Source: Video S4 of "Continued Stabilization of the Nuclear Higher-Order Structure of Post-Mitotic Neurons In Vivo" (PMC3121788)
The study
The authors isolate nuclei from the cerebral cortex of male Wistar rats of four ages (newborn, 7, 80 and 540 days) and lyse them with high salt and detergent to make nucleoids: naked, supercoiled DNA loops attached to a protein core, the nuclear matrix. They ask how DNA-matrix attachment compares between ages, and with liver cells.

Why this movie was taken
It is one of a set applying the same physical challenge to nucleoids of different ages and cell types. Here a single nucleoid from a 540-day-old rat neuron is exposed to 80 µg/ml ethidium bromide. The dye makes DNA fluoresce and also intercalates into it, unwinding the loops and putting mechanical stress on the matrix. Single panel, epifluorescence; shown in black-red-orange-yellow. The matrix has no separate label. About 30 images over about 30 s, in real time; no clock or scale bar in the frames.

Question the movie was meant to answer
How do the size, outline and brightness of the DNA signal behave during exposure to the dye, and what happens to the structure as a whole?

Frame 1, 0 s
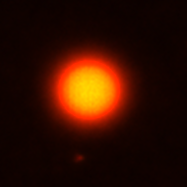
The nucleoid is what remains of a cortical neuron's nucleus once salt and detergent have stripped away membranes, histones and most soluble proteins: naked DNA loops, negatively supercoiled as prepared, anchored at their bases to the nuclear matrix. In the living neuron this anchoring helps organise a genome that no longer replicates but is heavily transcribed. Without histones, only supercoiling and the anchors keep the DNA gathered. Ethidium slides between base pairs and unwinds the helix. In rat hepatocyte nucleoids, that unwinding is known to let loops spread as a halo around the matrix, and the rotating, expanding DNA tears at its anchors (PMC2806039). In other nucleoids, low doses relax the loops and higher doses rewind intact ones, but loops with a strand break cannot be rewound (PMC1977490). The response at 80 µg/ml therefore depends on how many loops stay unbroken, and the movie tests whether an old neuron's matrix can bear the load.

The DNA is already stained, so the dye has entered and the torsional challenge has probably begun. The nucleoid is a single compact, nearly circular body with an unbroken outline, brightest at its centre, as expected where a roughly spherical DNA mass is thickest. The faint skirt around it could be extended loops, but out-of-focus epifluorescence would look similar. Nothing shows rupture or DNA spilling out; the matrix itself is unlabelled, so its integrity is inferred from the DNA's shape.

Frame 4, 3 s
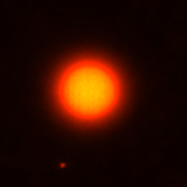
The nucleoid holds together through these first seconds: its DNA stays one round, smooth-edged mass, with no bulge, gap or escaping strand, so most loops are probably still held by their anchors.

The DNA signal fades slightly but steadily, most clearly at the centre, and the bright outline draws in by only a few percent. Rewinding loops could pull the mass inward, but compaction alone should concentrate the DNA and brighten the core, which is not what happens. Photobleaching of the bound ethidium is the simpler explanation, since a dimming object with blurred edges also looks smaller. A slow loss of focus could add to this.

Excited ethidium can also nick DNA, and a nicked loop loses its supercoils and spreads outward. The faint skirt does not widen, so there is no sign yet of large-scale loop relaxation or of the matrix giving way.

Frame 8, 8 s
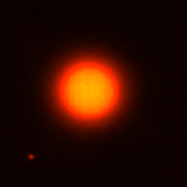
The nucleoid keeps holding its DNA under the dye's torsional load. Its outline stays round and smooth, and no sector swells, as might be expected if a patch of anchors failed and freed a cluster of loops. Because each anchored loop is its own topological domain, a nick should relax only that loop, so scattered damage could go unseen here; the movie excludes only large-scale release.

The DNA signal continues to fade gradually, and the bright outline tightens by roughly another 3%, evenly on all sides, without a sudden step. Continued net dye uptake should brighten the DNA, so binding is probably near equilibrium, with bleaching now outpacing any further uptake. Relative to its own core brightness the nucleoid keeps the same half-height width as at the start, so a uniform fade explains this tightening and there is no sign of real compaction by positive supercoiling. The surrounding skirt fades along with the core and does not expand, so the old neuron's matrix shows no sign of yielding.

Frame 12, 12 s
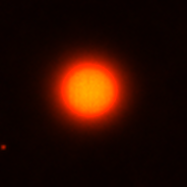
The nucleoid stays mechanically intact. Its DNA remains one round, smooth-edged mass, and the surrounding skirt does not widen, so neither widespread loop relaxation nor a local failure of the matrix is visible after about 12 s of torsional load.

The DNA signal dims only slightly, and its bright outline draws in by about 3%, at much the same pace as over the previous interval. The half-height width is still that of the first frame, so the body itself has not measurably narrowed: the fade alone lowers the outline, as bleaching would. Positive supercoiling should instead pack the DNA and brighten the core, and it does not, so compaction remains unproven.

A small fluorescent particle drifts away through the medium while the nucleoid stays in place. It could be a stained DNA fragment or debris, but it is already separate in the first frame, with no visible strand to the nucleoid and no gap in the nucleoid's edge, so it is not evidence that DNA is being shed.

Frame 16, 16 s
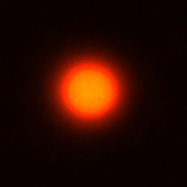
The nucleoid continues to carry its torsional load without rupture, but its loops may be starting to loosen. Its DNA stays one round, unbroken mass with no strands. The outer skirt, which until now faded in step with the core, has stopped fading and edges up while the core still dims, so its share of the light rises. Bleaching alone should dim both together. A few loops are probably relaxing outward around a core that stays anchored, although the change is still close to the noise. If dye binding is near equilibrium, something other than more dye must free them; illumination of ethidium-stained halos is known to break DNA (PMC5526987), and a nicked loop can unwind fully.

The bright outline draws in by roughly 3%, without a sudden step and at the same pace as before, and the core dims slightly. Bleaching still accounts for most of this. Further compaction by positive supercoils could be hidden beneath it, because without a bleaching-independent measure of DNA the two cannot be separated.

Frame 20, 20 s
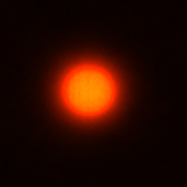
The nucleoid still holds its DNA as one round mass after about 20 s of torsional load, while a little DNA seems to spread into the space around it. The core dims slightly and the bright outline draws in by about 3%, gradually and without a jump. No bulge or strand appears, so the anchors show no sign of collective failure.

The core and the outer skirt no longer fade together. The skirt about one nucleoid radius beyond the edge is slightly brighter than at 16 s, on every side, and the body's half-height width has begun to shrink by 1–2%, which a uniform fade would not cause. Signal lost from the margin and gained farther out is what relaxing loops would give, with bleaching still causing most of the dimming. A loss of focus would also spread light outward, but it should soften and widen the body's edge, and the edge does not soften. The persistent core fits a matrix that bears the load, although a single unlabelled nucleoid cannot show how much reserve strength remains.

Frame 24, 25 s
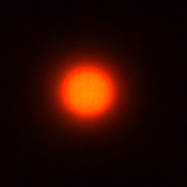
The nucleoid still keeps its core gathered after about 25 s, but a diffuse halo is now clearly growing around it. The glow one nucleoid radius beyond the edge gains about a fifth since 20 s, on every side, while the core goes on dimming. Bleaching cannot brighten anything, so some DNA has probably moved outward: loops are relaxing while their bases stay anchored. In rat hepatocyte nucleoids, ethidium-driven unwinding is known to make such halos around an undisturbed matrix (PMC2806039). Nicks made by the illumination may be adding to it, since loops hold supercoils only while their strands are intact.

The bright outline draws in by roughly another 3%, in small steps at about the same pace as before, mostly through bleaching, and the body itself narrows by about 2%. Its edge does not soften, which argues against simple defocus. The DNA mass, slightly wider in one direction, keeps its proportions, and no side spreads preferentially, so the matrix shows no local yielding.

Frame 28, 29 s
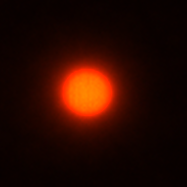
The nucleoid at about 29 s remains one round DNA mass, now inside a wider, faint halo. The halo gains about another third since 25 s, on all sides, while the core dims slightly and the bright outline draws in by about 3%. One edge retreats more than the opposite one, but the proportions hold, so a small shift of the whole body explains this better than local yielding.

Summed so far, the apparent diameter has fallen by roughly a fifth. A uniform fade accounts for most of that, since a dimming object with blurred edges looks smaller; relative to its own brightness the body has narrowed by only about 6%, all of it since 12 s, when the halo began to grow. That pairing favours loops at the margin relaxing outward over the whole mass being pulled in by positive supercoils, though some compaction is not excluded.

The loops spread a little but the core neither bursts nor breaks up, consistent with a matrix that keeps their bases anchored. Whether that stability comes with age requires the same challenge in younger neurons and liver cells.

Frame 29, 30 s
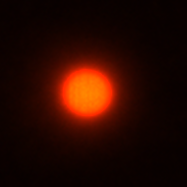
The nucleoid does not measurably change in this last second. Its DNA stays one round, smooth-edged mass within its faint halo, and any difference in core brightness, outline or halo is too small to separate from frame-to-frame variation.

The absence of a late jump still matters. A matrix near its breaking point could give way abruptly once enough anchors had failed, but no bulge, strand or breach of the core appears even now. Over 30 s of exposure the core fades by a little over a quarter and its bright outline draws in gradually, while from about 12 s the glow one nucleoid radius outside roughly doubles. Bleaching probably explains most of the fade and much of the apparent shrinkage; outward relaxation of some loops best explains the halo, and compaction by positive supercoils remains possible but unproven. The structure as a whole survives. Slower failure, beyond half a minute, remains untested here.

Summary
A nucleoid is naked, supercoiled DNA held as loops by anchors on the nuclear matrix. Ethidium unwinds the helix; in rat hepatocyte nucleoids this spreads the loops into a halo and pulls on the matrix (PMC2806039), whereas in other nucleoids high doses rewind loops that are unbroken (PMC1977490). At 0 s the DNA is already stained, so the start of dye entry is missed. The response then has two phases. From 0 to about 12 s the nucleoid only fades: core and skirt dim together and the body keeps its half-height width, so bleaching is a sufficient explanation. From about 12 to 30 s the core goes on fading, but a faint halo grows on every side and the body itself narrows slightly. The core stays one smooth, nearly circular mass throughout, without rupture.

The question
The movie answers it largely. Between 0 and 30 s the bright outline shrinks by about a fifth, keeping its slightly oval, smooth shape, and the core loses a little over a quarter of its brightness on an approximate scale recovered from the display. Most of that shrinkage is what a fade alone would produce; relative to its own brightness the body narrows by only about 7%, all after 12 s. Over the same period the glow one nucleoid radius beyond the edge roughly doubles despite bleaching. Some loops are therefore probably relaxing outward into a small, even halo around a core that holds. The structure as a whole survives: no frame shows bursting, fragmentation or strands escaping. Matrix integrity is inferred from DNA shape. Under the same challenge, the newborn hepatocyte nucleoid in this set swells to roughly twice its diameter and loses its core, and the 80-day hepatocyte keeps a core inside a large halo, while newborn and 80-day neuron nucleoids stay compact. Stability in this assay is thus not peculiar to the old neuron, although one nucleoid per condition cannot measure an effect of age.

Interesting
1. The halo spreads while the core shrinks, but only after about 12 s. A delay fits loops freed one by one, as light-excited ethidium breaks strands (breaks during imaging are known in ethidium-stained halos, PMC5526987); slow unwinding of entangled loops is an alternative. Confidence is moderate for the spread, because a simple loss of focus should soften and widen the edge, which does not happen, and low for the cause. Interrupted illumination would test this: nicking should follow light dose rather than time in the dye.

2. The body's shoulder loses more than its centre. The innermost bright region keeps its width while the rim draws in, so the core looks flatter by 30 s. Loops at the margin may be supplying the halo first, or the rim may be pulled inward. Confidence is low, because the display scale is only approximately recoverable. Confocal sections and a bleaching curve from fixed nucleoids could separate these.

3. The nucleoid moves little while a fluorescent particle, already separate at 0 s, drifts most of a nucleoid diameter by 8 s. The nucleoid may adhere to the glass, which could constrain its deformation. Confidence is moderate for adhesion and low for any mechanical effect. Repeating the challenge on non-stick glass would test both.

